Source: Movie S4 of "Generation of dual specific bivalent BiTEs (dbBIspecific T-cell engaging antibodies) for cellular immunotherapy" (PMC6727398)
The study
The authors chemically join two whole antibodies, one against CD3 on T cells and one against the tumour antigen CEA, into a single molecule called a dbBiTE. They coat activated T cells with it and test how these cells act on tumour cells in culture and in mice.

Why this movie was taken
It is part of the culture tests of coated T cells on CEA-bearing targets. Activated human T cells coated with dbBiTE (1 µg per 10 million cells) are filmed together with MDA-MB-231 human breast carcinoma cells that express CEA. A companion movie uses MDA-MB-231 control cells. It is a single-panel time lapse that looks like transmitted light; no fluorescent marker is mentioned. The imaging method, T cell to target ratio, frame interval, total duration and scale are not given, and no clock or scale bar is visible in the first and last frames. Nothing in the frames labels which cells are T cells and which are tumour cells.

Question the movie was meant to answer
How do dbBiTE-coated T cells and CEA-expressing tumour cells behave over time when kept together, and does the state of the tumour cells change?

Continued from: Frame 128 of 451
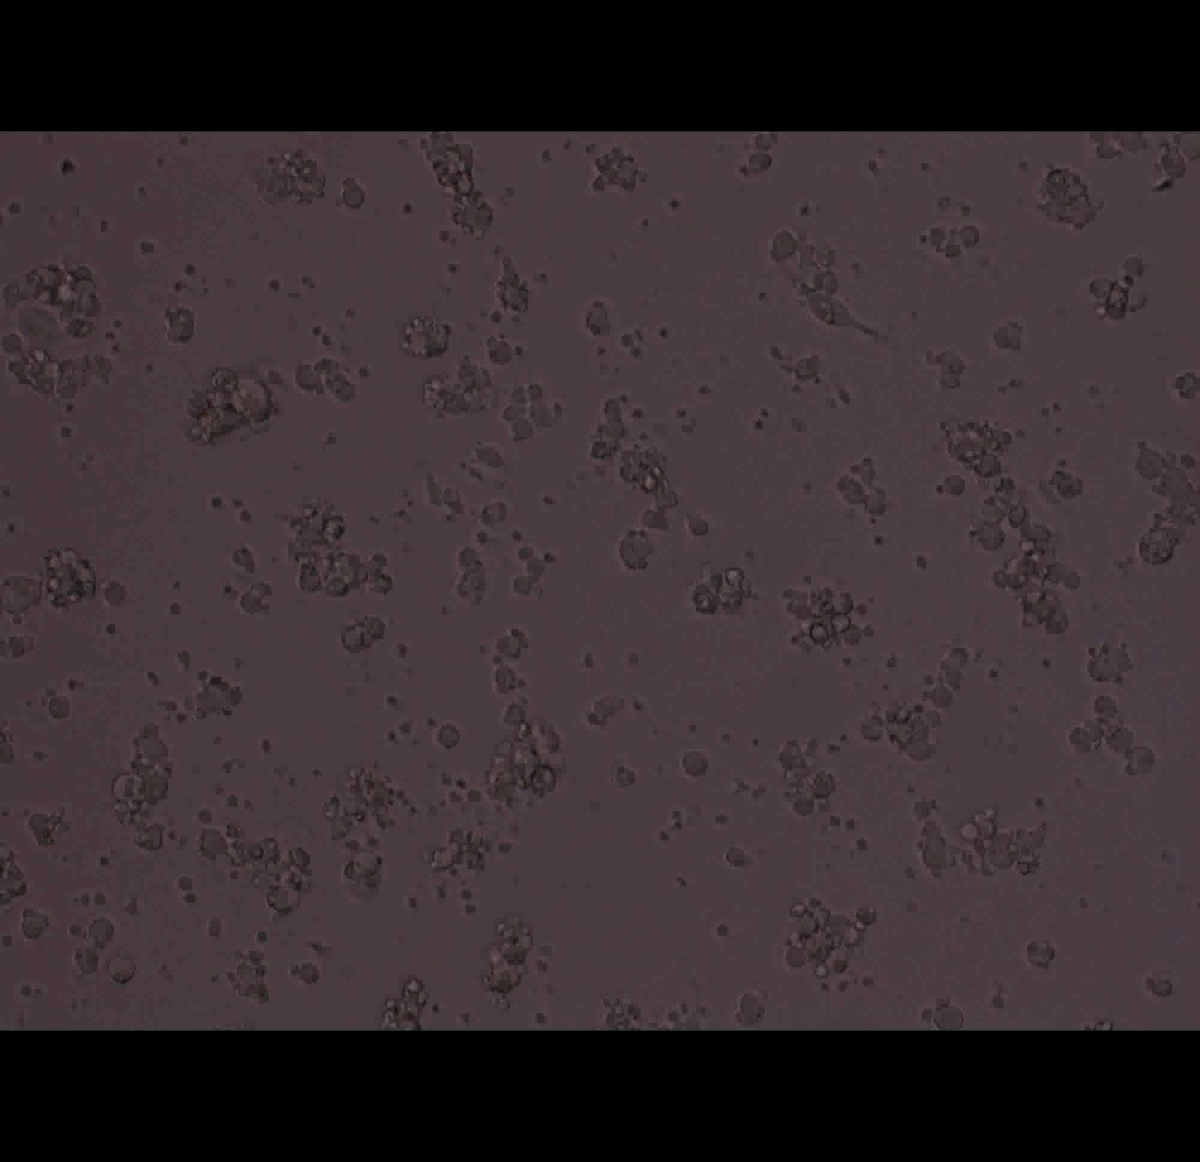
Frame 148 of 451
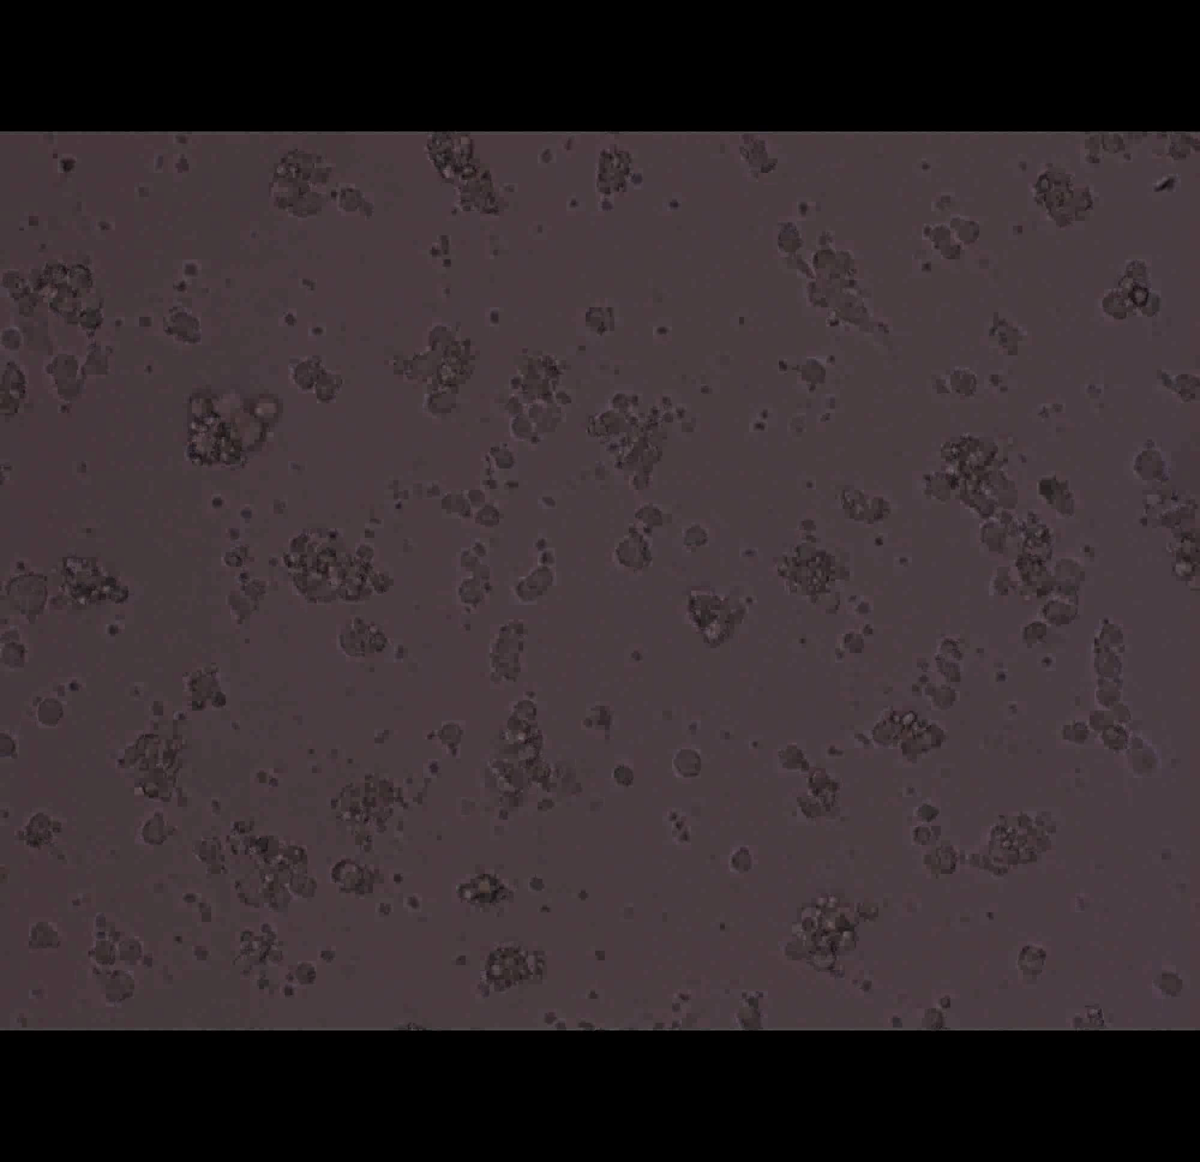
The mixed clumps are tightening, and individual large cells inside them are becoming harder to make out. Contractile T cells tugging on their neighbours would explain this, with or without target breakdown. The two-lobed group left of centre gradually draws into one knobbly mass, while two groups above it merge early and a dark, elongated cluster moves in to join nearby rounded cells.

I should correct my reading of the upper-left balloon as a stable cell: smooth bulges appear on different sides, nearly vanish midway, then return as at least two. Fluid-filled blebs growing and retracting would fit membrane injury, but the clump may simply be rolling through focus.

In the lower-left clump, a rounded cell loses its outline late and leaves a ragged, grainy patch, consistent with fragmentation or with being covered. The upper-right spindle cell keeps its tail, now fainter, and its body merges with its neighbours, so its adhesion may be weakening. Isolated large cells remain round and intact.

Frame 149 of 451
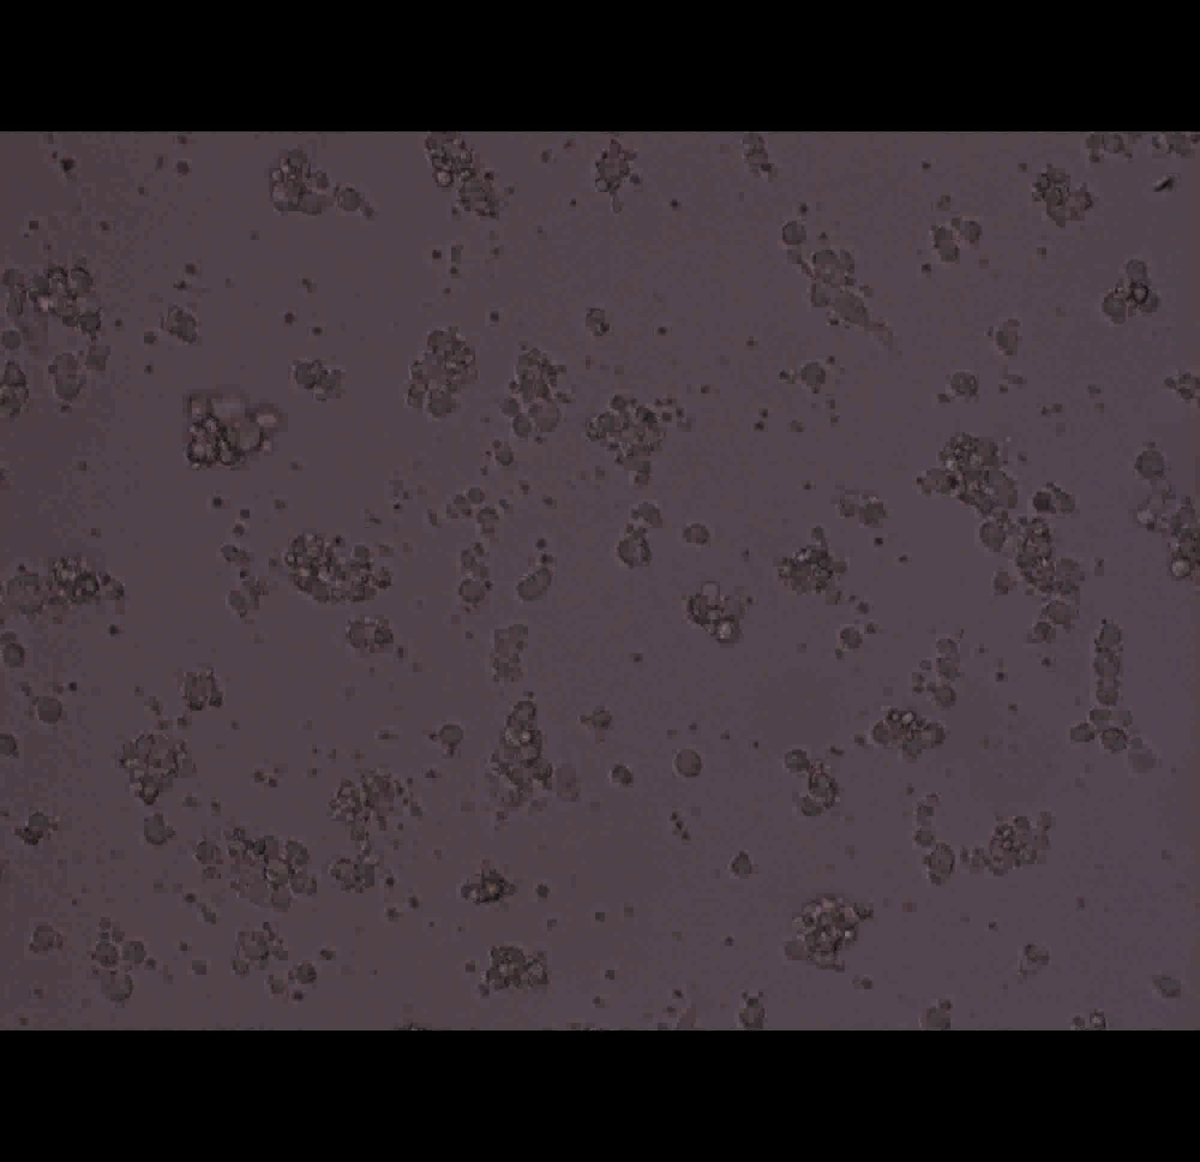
The cells in the mixed clumps have shifted again while most isolated cells hold their places, so T-cell crawling and tugging remain the likeliest cause. Left of centre, a ragged group has rounded into a compact mass. Two lower-left clumps now nearly touch through a bridge of cells, while a lower-right clump has loosened. The light changes, but the cells move about as far as in any other step.

The dark cluster just right of centre now carries a pale, thin-walled bulge at its edge, opposite a bright sphere that was already there, and the upper-left clump again shows several smooth bulges. Fluid-filled blebs on injured cells would look like this, consistent with perforin or apoptotic damage, but neither the bulging cell's identity nor any rupture is visible, and one frame cannot show whether the new bulge lasts.

The upper-right spindle cell's tail is distinct again, so its earlier fading probably reflected contrast rather than weakening adhesion. This probable tumour cell is still spread despite its contacts, so injury remains uneven.

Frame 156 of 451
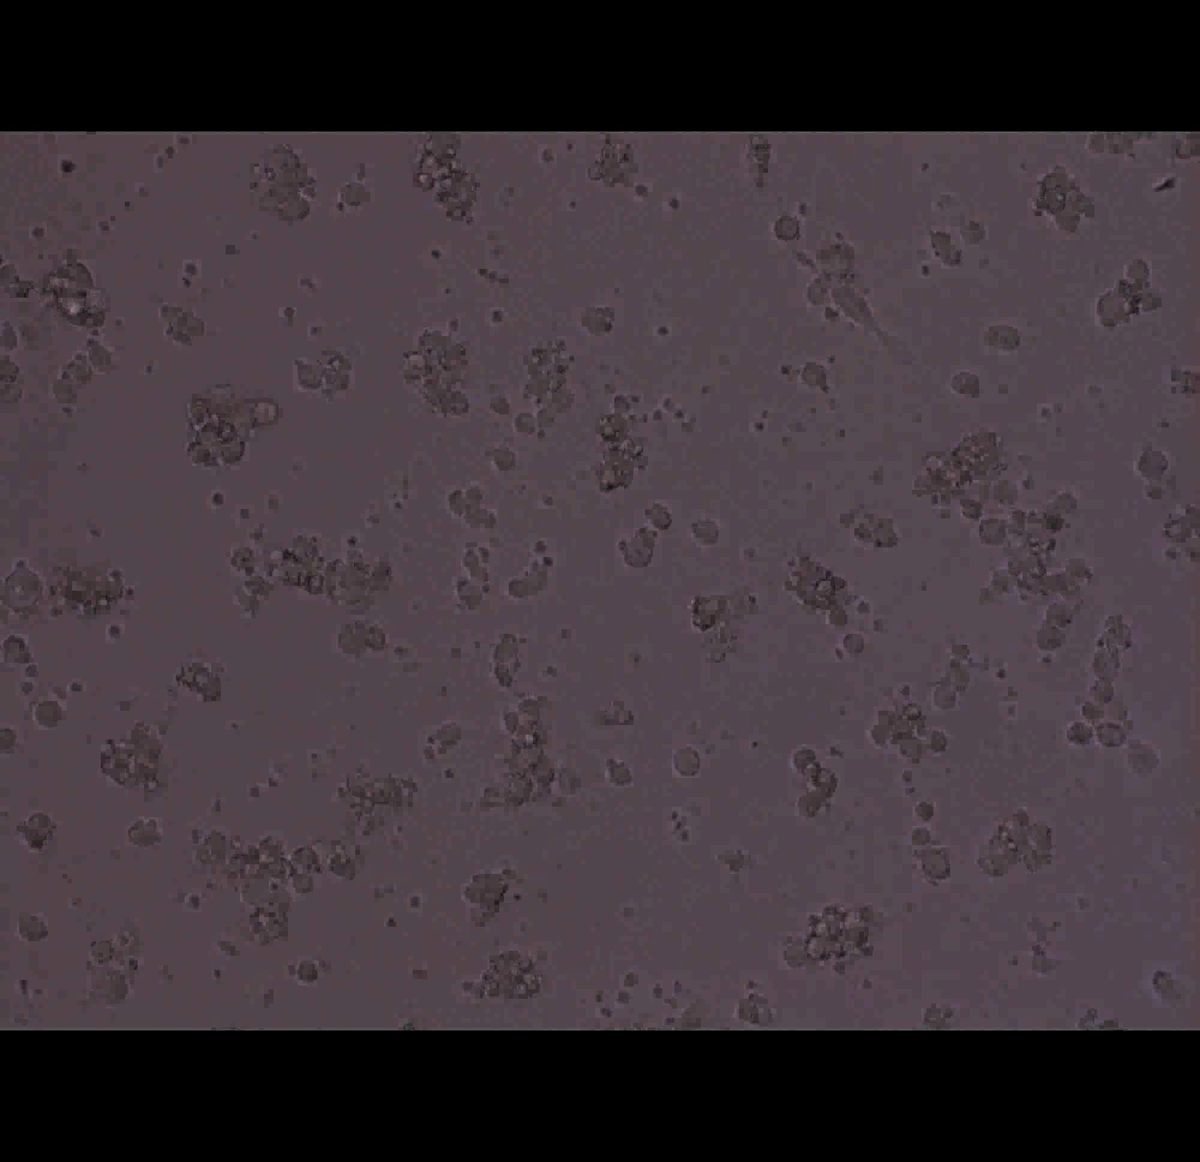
The mixed clumps are exchanging cells as well as growing, as expected if motile T cells pull on several neighbours and weaker contacts give way. At lower left, the bridging cells leave the upper clump and stay with the lower one, which also gains a ragged group on its underside. Above them, a compact clump stretches out early to meet loose cells beside it, while a broad mid-field clump narrows into a dense column.

The upper-left clump's several bulges give way to one prominent balloon at its edge, still present but fainter at the end. Blebs may be retracting or merging on an injured cell, though rotation of the clump could hide some. On the cluster right of centre, the thin-walled bulge is gone within a frame, as a retracting bleb would be. The separate bright sphere below it lasts until contrast falls at the end, then looks like a grainy patch; I would not call that collapse.

The upper-right spindle cell's tail is now long and sharply tapered, so this probable tumour cell remains adherent, and isolated large cells are still intact.

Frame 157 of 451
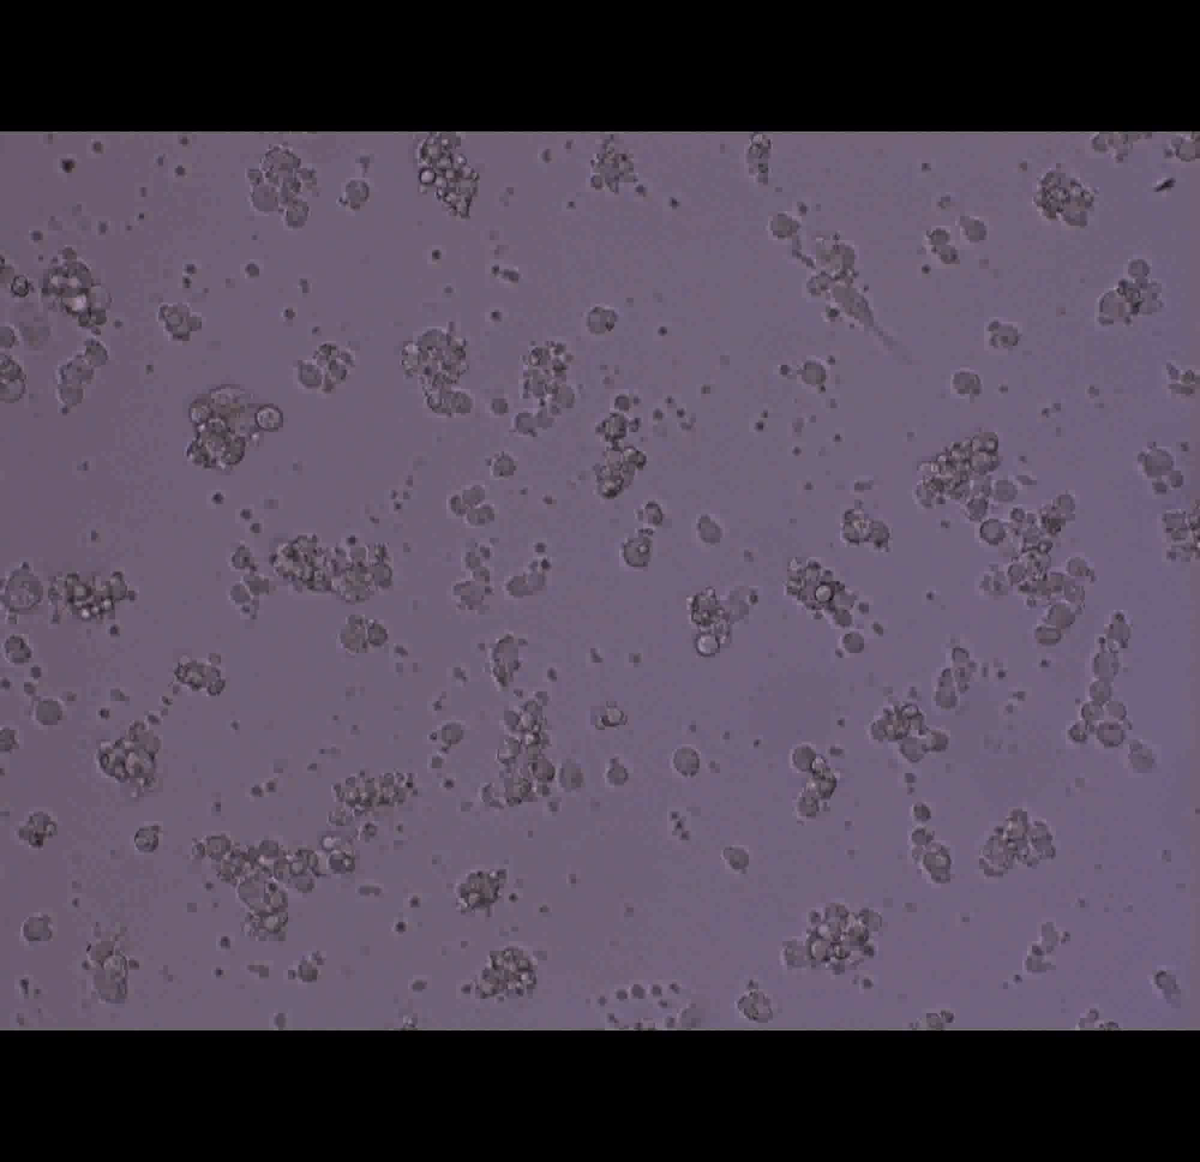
The clumps keep most of their members while cells shift within them, so contacts seem stable enough to hold groups together without fixing every cell. Left of centre, the chain's main mass looks more compact while a few small cells remain apart beside it. Isolated cells mostly hold their places. Cells move no further than in other steps, but the brighter, sharper image makes their outlines easier to see.

The upper-left balloon is now a discrete, rimmed sphere at the clump's edge. The sphere on the dark cluster right of centre is also sharply rimmed again where I saw a grainy patch, so that graininess was poor contrast, not collapse. Swelling after perforin or apoptotic damage remains plausible for both, but an ordinary rounded cell would look similar, and I see no rupture. A ragged patch in the lower mid-field now reads as an intact oval cell, so graininess alone is poor evidence of fragmentation.

The upper-right spindle cell keeps its tail, so this probable tumour cell remains attached.

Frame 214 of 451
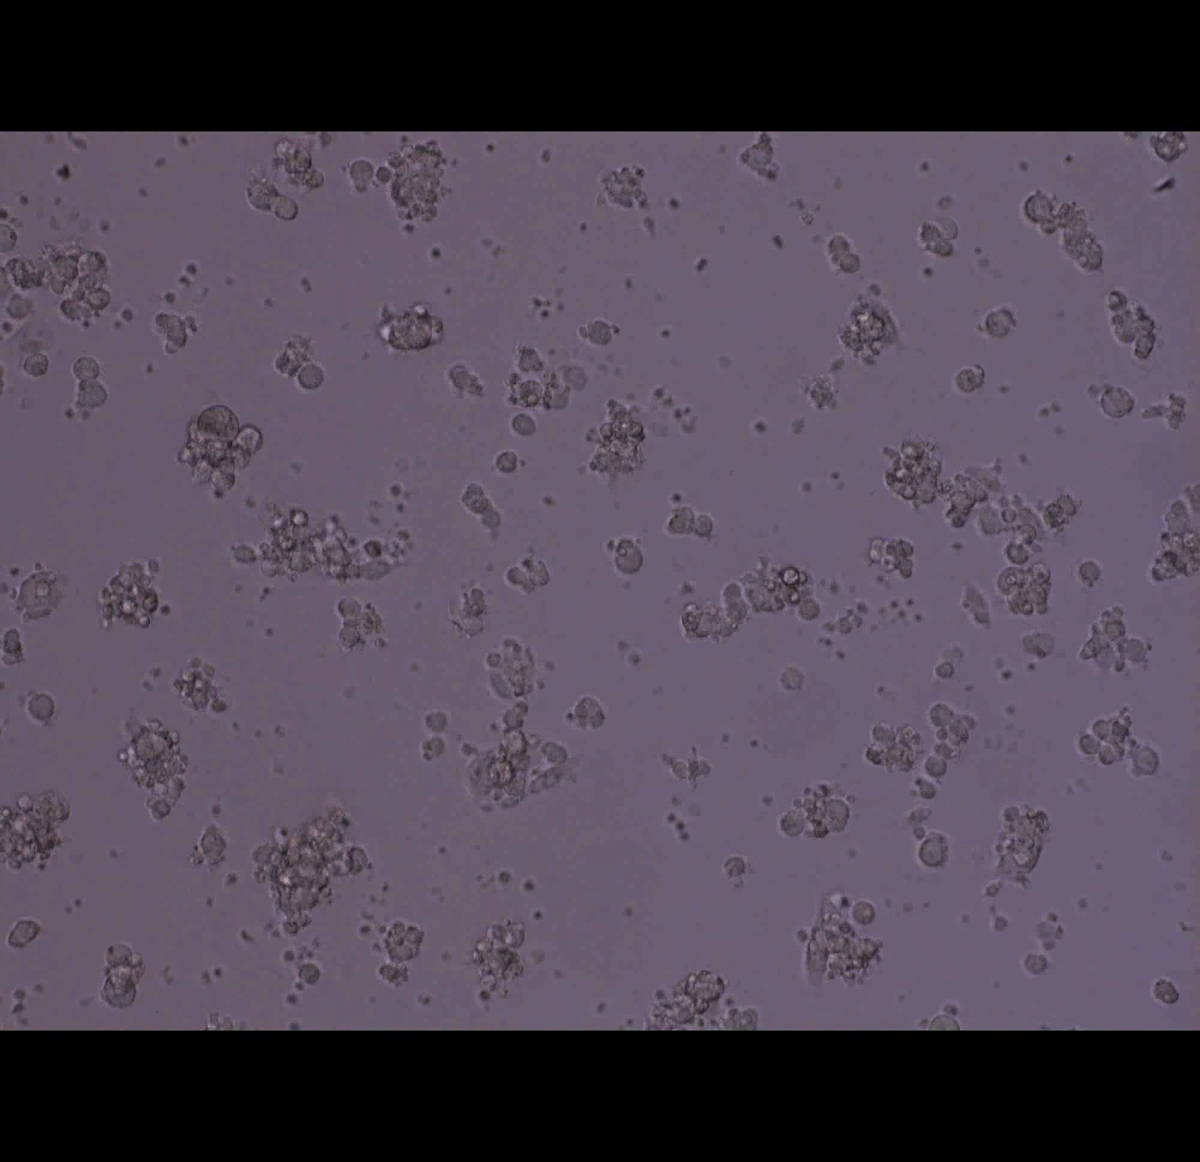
The mixed clumps are coalescing while single large cells meet opposite fates. At upper right, the spindle-shaped probable tumour cell keeps its tail at first, with rounded cells pressed against its body. A bright, smooth sphere then swells at the end opposite the tail, the tail retracts within about six frames, and knobs soon cover both parts, leaving a compact cluster. Ballooning followed at once by loss of adhesion is what perforin and granzyme injury could produce, and it is the most suggestive sequence so far. A neighbour rounding up on top while T cells pull the spindle loose could look alike, and no rupture is visible.

Mid-field, an isolated round cell does the reverse: it elongates, pinches in the middle and separates into two daughters, joined briefly by a thin bridge, which then put out fine processes. It is clearly alive, although a tumour cell and an activated T-cell blast would divide alike.

At lower left, two clumps touch, form a two-lobed body and contract into one mass, probably drawn together by crawling T cells and cell–cell adhesion. The upper-left clump still carries smooth domes without visible rupture, so injury remains uneven and killing unproven.

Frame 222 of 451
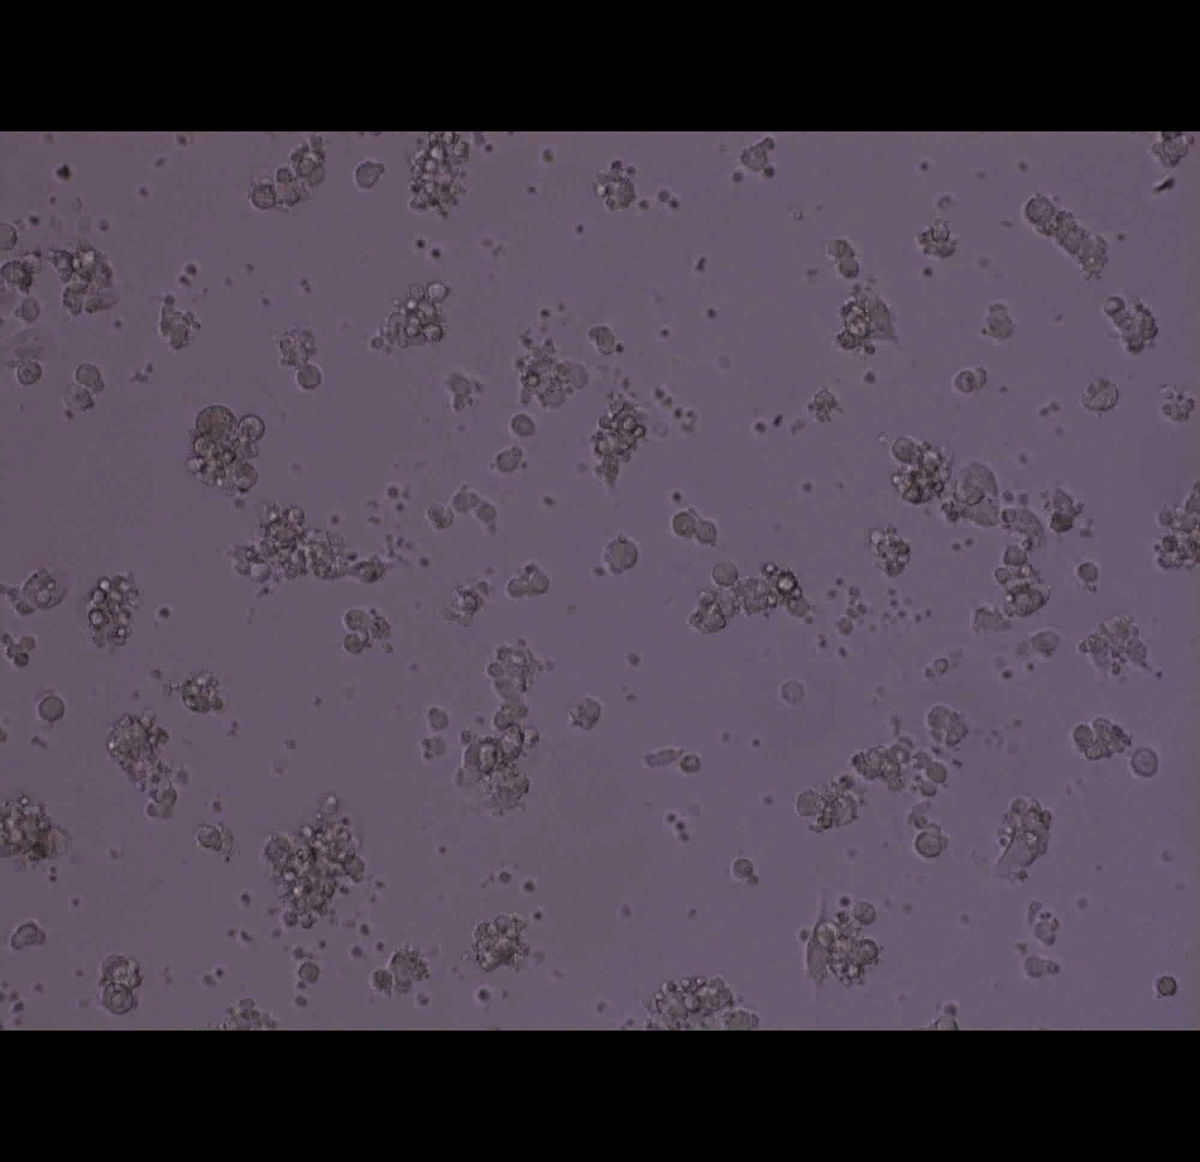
The mixed clumps are holding together while their cells reshape them, and some cells at their edges can still spread. Above mid-field, loose cells around a large pale one draw into a single clump, and the broad lower mid-field clump pulls in its flatter flank late to form a denser column. Crawling T cells and cell–cell adhesion probably do this, since many isolated cells barely move.

A pointed, flat sheet extends from the cluster at upper right, and two lower-right clumps also have flat or tapered margins. These cells keep working adhesions and actin, so if they are tumour cells, contact has not disabled every target.

The upper-left clump's large sphere persists beside a smaller one without visible rupture, consistent with swelling but not proof of lysis. In the lower mid-field, the two daughters of the recent division draw in their fine processes and settle as an elongated cell beside a round one, so both remain viable. I see no clear new killing.

